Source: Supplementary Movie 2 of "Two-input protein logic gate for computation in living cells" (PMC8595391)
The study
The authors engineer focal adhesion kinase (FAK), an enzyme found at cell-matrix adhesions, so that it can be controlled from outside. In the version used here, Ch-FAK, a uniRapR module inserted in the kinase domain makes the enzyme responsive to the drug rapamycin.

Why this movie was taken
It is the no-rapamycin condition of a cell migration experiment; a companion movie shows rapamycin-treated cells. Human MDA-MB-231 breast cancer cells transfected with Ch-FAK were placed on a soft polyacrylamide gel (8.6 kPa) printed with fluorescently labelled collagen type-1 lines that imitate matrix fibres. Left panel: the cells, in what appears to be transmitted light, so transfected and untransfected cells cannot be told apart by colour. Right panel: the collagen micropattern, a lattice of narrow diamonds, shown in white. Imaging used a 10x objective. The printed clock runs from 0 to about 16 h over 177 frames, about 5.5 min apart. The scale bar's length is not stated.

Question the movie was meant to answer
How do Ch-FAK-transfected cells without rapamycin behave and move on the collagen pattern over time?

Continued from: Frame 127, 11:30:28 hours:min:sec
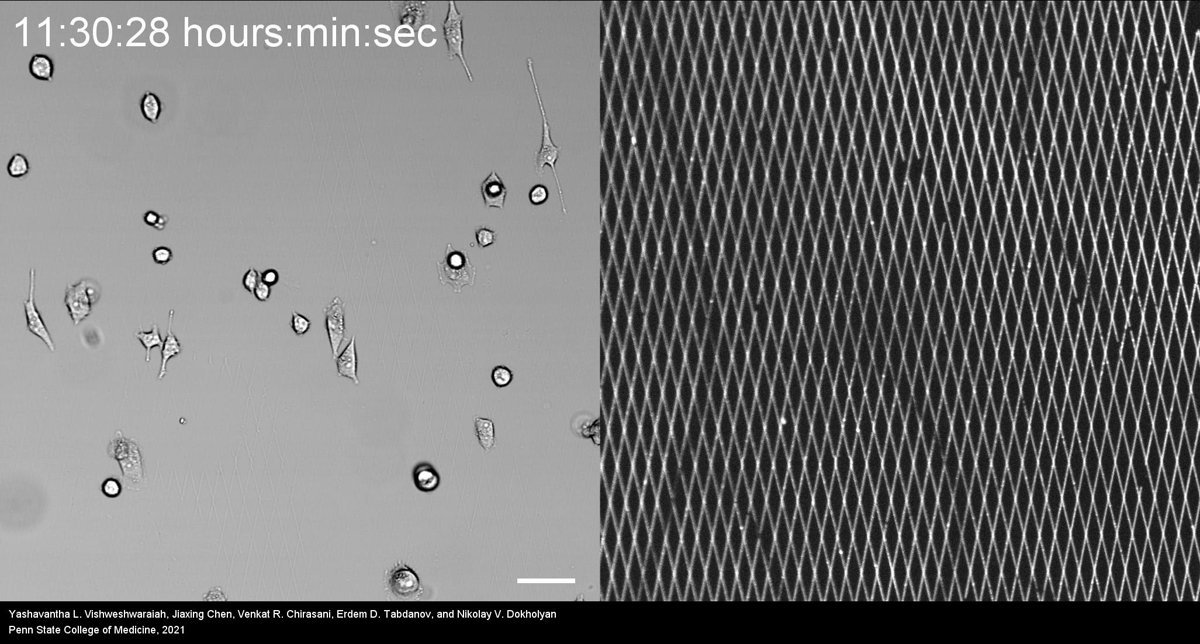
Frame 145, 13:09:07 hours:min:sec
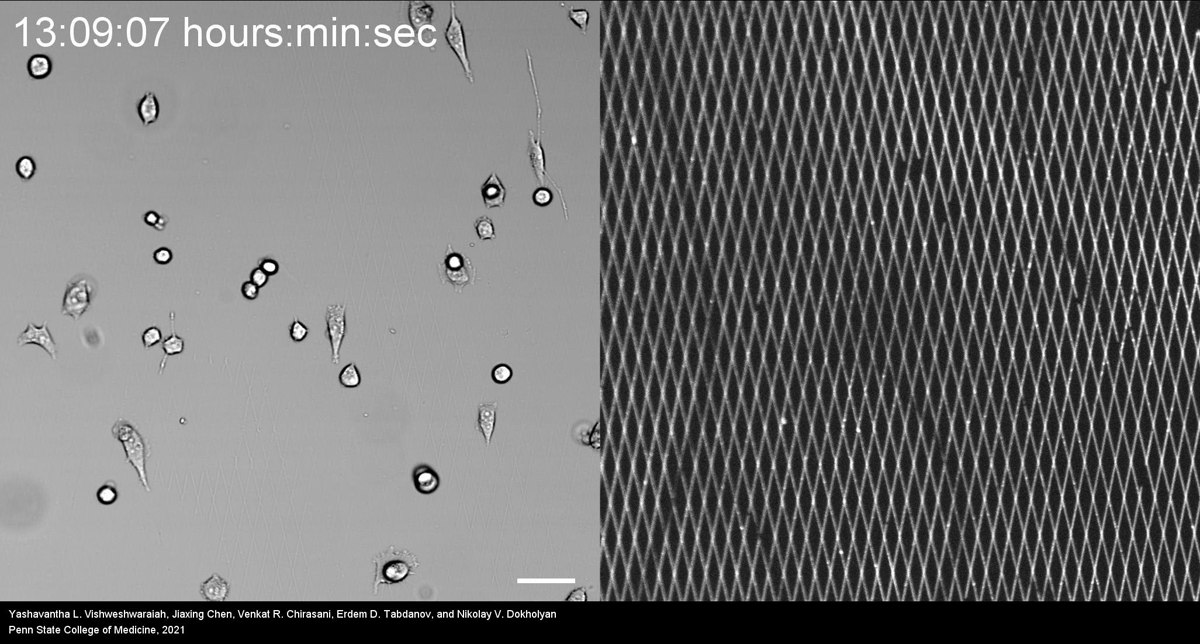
Loss of grip now outweighs gain, and cells that had aligned are contracting rather than crawling. In the central pair, the lower spindle shortens to a teardrop by 12:03:21 and rounds further by 13:09:07, while its partner keeps a broad end and a tapered one. Both probable daughters draw in: one becomes a ball, the other a compact body still joined to thin strands along the pattern. Such strands are probably retraction fibres, showing that collagen anchors can outlast the cell's spread shape. The cluster of three rounds up into a chain between 12:52:40 and 13:09:07.

Polarity is not lost everywhere. The broad cell at lower left gradually sharpens into a long taper, and the blunt cell at right regains a tip. The far-left spindle instead turns into a crosswise arch, probably by gripping several lines.

The upper-right ball stays refractile for nearly two hours without daughters, making division less likely than adhesion loss. Ch-FAK's part in this remains unresolved.

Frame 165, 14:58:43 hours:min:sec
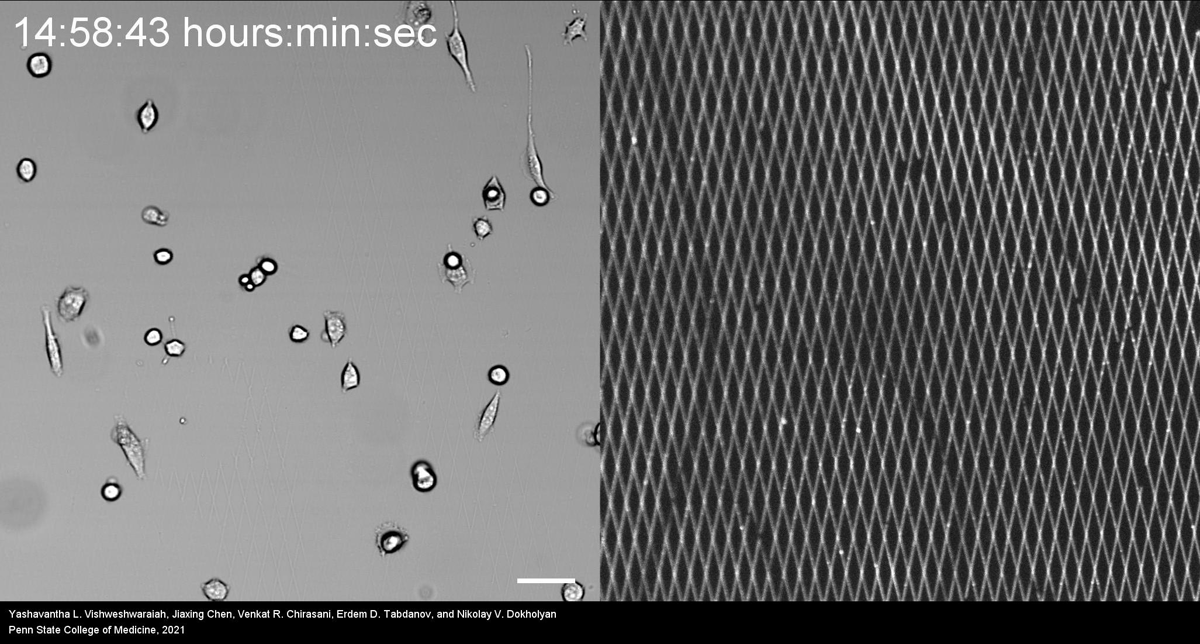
Grip is being rebuilt in some cells, which partly reverses the contraction I described last. The far-left cell goes from a crosswise arch to three-pointed, then by 14:42:16 to a spindle along the pattern. It probably released its side adhesions, leaving tension on one axis. The blunt cell at right loses its lower tip by 13:25:33, broadens, then sharpens into a spindle tilted the other way, as if switching to the diamond's other side. In the central pair, the lower cell rounds, then regains a point by 14:42:16, while its partner shortens. The lower-edge cell repeatedly extends and withdraws its thin margin, yet shifts about one body length, so unstable polarity can still yield slow travel.

Death probably continues too. One end cell of the chain of three breaks into small round bodies by 13:47:28, suggesting apoptotic fragmentation. Between 14:20:21 and 14:42:16 a small ball with a fragment, possibly the blebbed cell's remains, abruptly turns pale and less refractile, consistent with membrane rupture, although spreading is possible.

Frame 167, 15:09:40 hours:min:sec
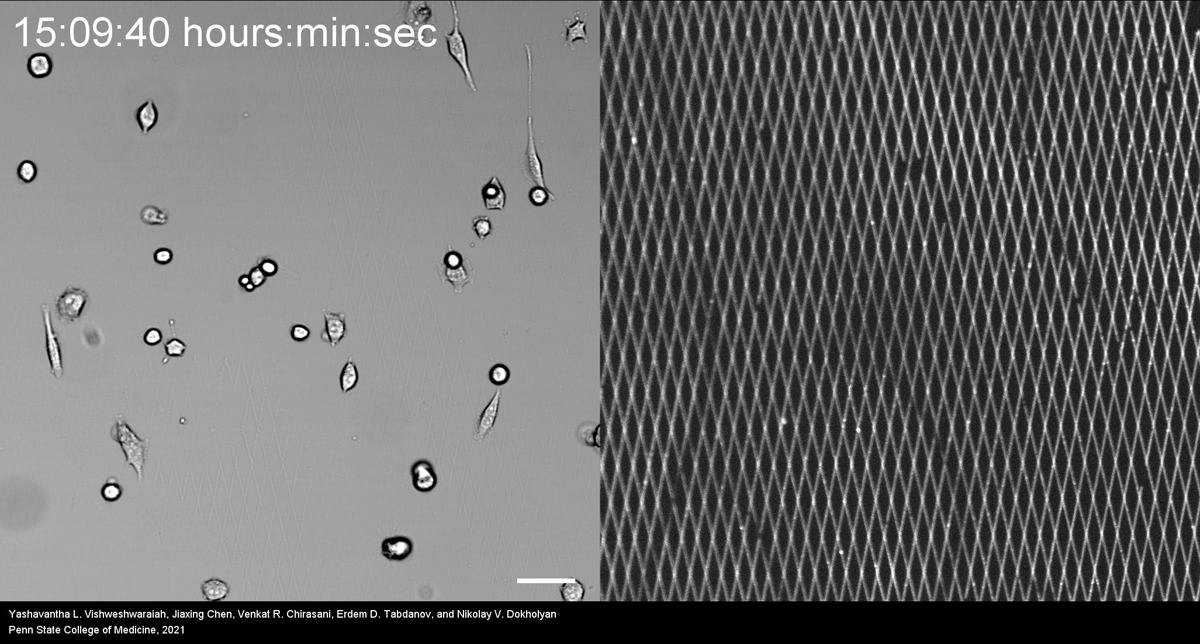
The lower-edge cell has abruptly given up its spread adhesions, ending its long run of restless protrusion. At 14:58:43 it is a thick body still fringed by a thin, ragged margin; by 15:04:12 it is a smooth refractile ball with no margin, and by 15:09:40 a lumpy oval. Withdrawal of the last sheets within one interval suggests end adhesions failing under actomyosin contraction. The lumps may be cortical blebs, from unusually high contractility or early apoptosis. Mitotic elongation is also possible, but an oval so soon after rounding would be fast, and no cleavage furrow or daughters are clear yet.

The lower cell of the central pair instead loses its blunt, cornered base and becomes two-pointed along the pattern, probably by releasing one side anchor so that tension settles on a single axis. The broad cell at lower left grows more jagged along its sides without travelling. Most other cells, including the fragmented chain and the probable daughter held by thin strands, hardly change.

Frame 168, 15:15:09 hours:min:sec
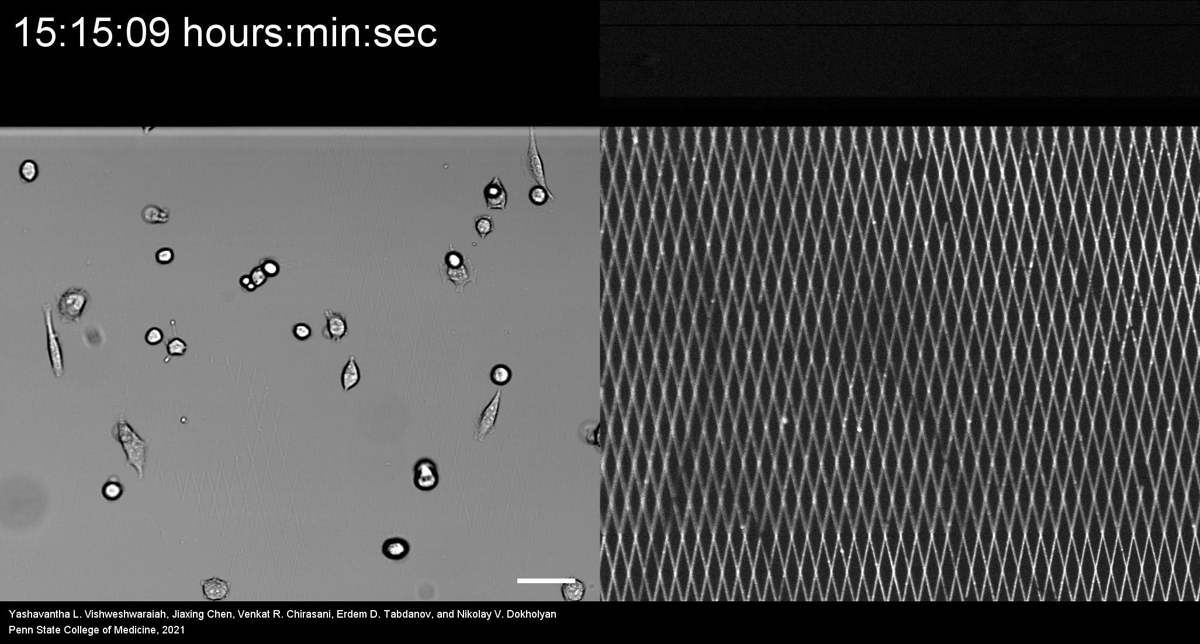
The visible cells are mostly holding their grip, and the clearest change is in the recently rounded lower-edge cell. Its lumpy outline smooths into a compact, refractile oval, with no furrow, fragments or renewed margin. If the lumps were blebs, the cortex has probably pulled them back in, which fits a contractile burst after adhesion release better than progressing apoptosis. Mitotic rounding remains possible.

In the central pair, the upper cell's lower tip shortens while its ragged upper side persists, a small loss of end grip, whereas its partner stays two-pointed along the pattern. The two bodies in the large lower-right ball shift slightly against each other without spreading, so this still is not evidence of division. The strand-held probable daughter and the fragmented chain barely change, and the spindles stay aligned without clear travel.

The cells along the top are hidden by a blank strip from an image shift, so their absence is not detachment.

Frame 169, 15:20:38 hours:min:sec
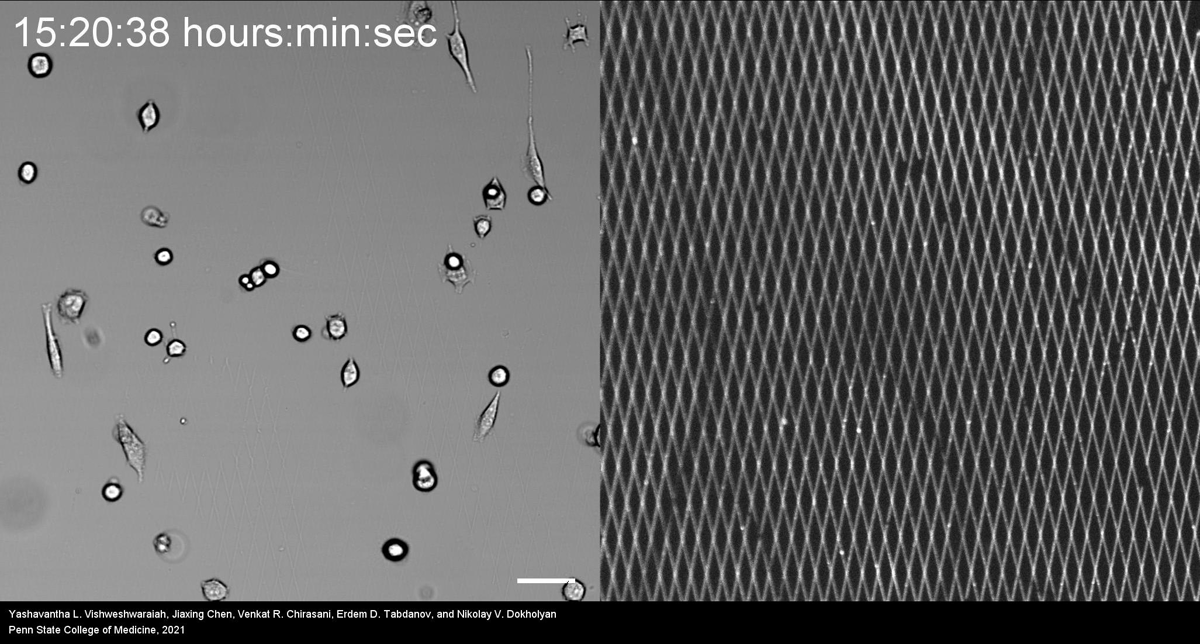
The attached cells kept their hold over this interval, and the return of the hidden upper region confirms that the cells there had not detached. The upper-right spindle is still anchored by its long thin process along the pattern, and near the top a compact cell keeps two short tips while another is stretched between four corners, probably pinned to neighbouring collagen lines.

The one new arrival, near the lower left, is a small granular body beside a faint, round, almost empty outline. It was absent 5.5 min earlier, so it probably drifted in rather than crawled. A shrunken body with a pale balloon-like outline suggests a dying cell whose membrane has swollen away from its contents, though its origin is not visible.

The recently rounded lower-edge cell remains a smooth, refractile oval without furrow or blebs, leaving adhesion release and mitotic rounding both open. In the central pair, the upper cell's ragged margin only rearranges slightly, and the strand-held probable daughter keeps its anchors.

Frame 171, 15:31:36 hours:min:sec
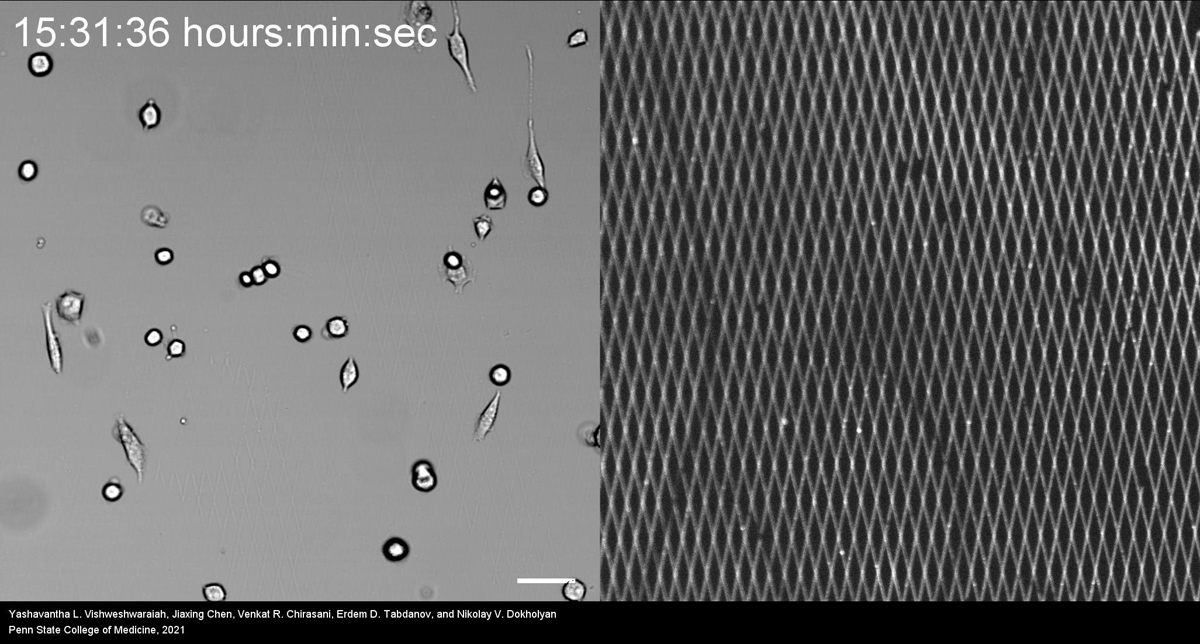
Several cells that were stretched between collagen anchors are losing them and rounding, while the aligned spindles hold. In the central pair, the upper cell draws in its ragged margin by 15:26:07 and is a refractile near-ball by 15:31:36, with only small projections at its edge. Near the top right, the four-cornered cell becomes a compact oval, and a two-tipped cell at upper left shortens. Actomyosin contraction outlasting weak end adhesions is the likely cause, although mitotic rounding cannot be excluded for any single cell. The upper-right spindle pulls in its lower tip beside the round cell but keeps its long process.

In the chain of three, the two small bodies at one end become a single smooth ball by 15:26:07. My reading of apoptotic fragmentation is therefore doubtful: they may have been large blebs that were retracted, or one may now hide the other.

The granular body with its balloon-like outline is gone by 15:26:07, which supports loose, drifting remains.

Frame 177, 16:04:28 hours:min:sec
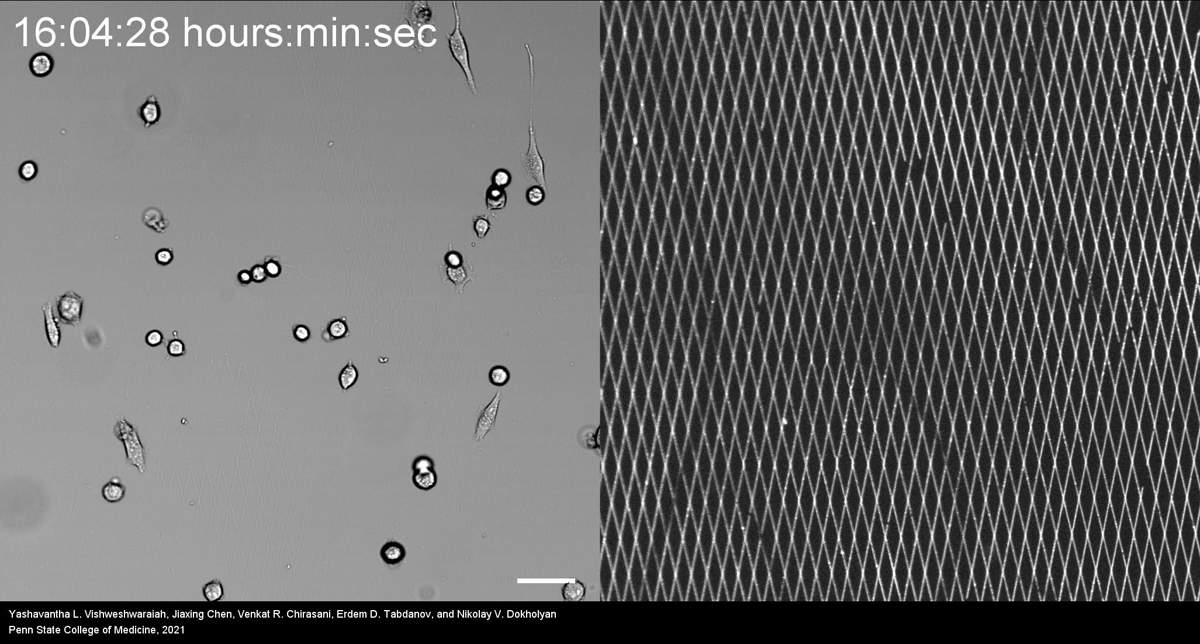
Adhesion loss now ends in probable death for at least one cell, and fluid flow moves cells farther than crawling does. The formerly four-cornered cell near the top right is a smooth ball by 15:37:04, a knobbly cluster of blebs by 15:48:02, and gone by 15:59:00. Rounding, then blebbing, then loss from the surface suggests apoptosis with detachment, and argues against mitosis. A loose round cell enters from the top by 15:37:04 and crosses much of the field in under half an hour, then stops against a compact cell and its rider at right. A tiny two-part fragment drifts the same general way past the central pair, supporting flow as the common driver.

Attached cells barely travel. The far-left spindle withdraws its long upper process, and the spread cell beneath its rider at right draws in its margin, probably as contraction outlasts weak end adhesions. The round cell at lower left loses much of its refractility after 15:53:31, either beginning to spread or losing membrane integrity; the run ends before this is settled. The upper-right spindle keeps its long process. The central upper cell stays round without dividing.

The run ends with guided shape in a minority and little sustained migration; Ch-FAK's part needs the rapamycin comparison.

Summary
MDA-MB-231 cells hold printed collagen lines, probably through integrin adhesions, and actomyosin tension between those anchors shapes them. Uneven grip helps decide whether a cell polarises, balances or rounds up. At 00:00:00 the cells were a mixture of round and partly spread. By 01:11:14 more had become spindles along the diamonds, and by 03:11:48–04:28:31 some were strongly elongated and a few crawled slowly. Alignment stayed reversible: spindles collapsed, and several later recovered. One large round cell probably divided between 01:33:09 and 01:38:38. Another clearly did between 05:06:52 and 05:12:21, after about an hour of rounding, and its daughters were aligned spindles by 07:34:50. Death is probable in several cells: one ballooned at the right edge from about 06:34:33, one collapsed into blebs by 07:34:50, and one blebbed at 15:48:02 and was gone by 15:59:00. Around 09:40:52, thin margins probed sideways with little net travel. From about 11:30:28 rounding became common, and by 13:09:07 loss of grip outweighed gain. Some cells rebuilt spindles by 14:42:16, but at 16:04:28 many were compact, a minority remained aligned, and loose cells drifted.

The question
The movie answers this partly. Without rapamycin, this population attaches unevenly, aligns reversibly with the collagen and shows little sustained migration. Frames 01:11:14–04:28:31 show alignment and slow crawling, 09:40:52 shows protrusion without much travel, and 13:09:07–16:04:28 show widespread rounding alongside a few persistent spindles. Fast displacements were probably drift and should not count as migration. The movie cannot show how Ch-FAK-transfected cells specifically behave, because they cannot be identified here and endogenous FAK may support adhesion. Nor does it show that uninduced Ch-FAK causes the weak migration. That needs identified transfected cells, tracked speeds and the rapamycin companion movie, which is itself an uneven match: its field is far more crowded and its clock stops at about 7 h 40 min.

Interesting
First, many cells round up late although the collagen lattice keeps its geometry, so gross loss of the pattern is unlikely. The label's contrast falls by about a third, through bleaching, focus or display, so repeated light exposure is one candidate; worsening medium or weakening adhesion are others. I am fairly sure of the trend, but not of its cause. Reduced illumination, fresh medium, viability dyes and a myosin inhibitor would help separate these.

Second, a single round cell sits against a spread partner at right from 00:00:00 to 16:04:28 without spreading. The rider on the neighbouring spread cell behaves differently: it resolves into two bodies by 03:33:43, and one slips off and flattens on the gel by 05:56:12. Cell–cell adhesion, early engulfment or a tethered dying cell are possible for the one that stays. Confocal imaging with membrane, cadherin and death markers would test it.

Third, the upper-right spindle keeps a long, thin process from about 04:28:31 through 16:04:28, but not as a fixed anchor: it shortens by about half between 06:12:38 and 07:34:50, then lengthens again. This suggests a process that is repeatedly re-anchored; whether it bears load is a guess. Paxillin imaging, traction microscopy and laser cutting would reveal adhesions, force and recoil.

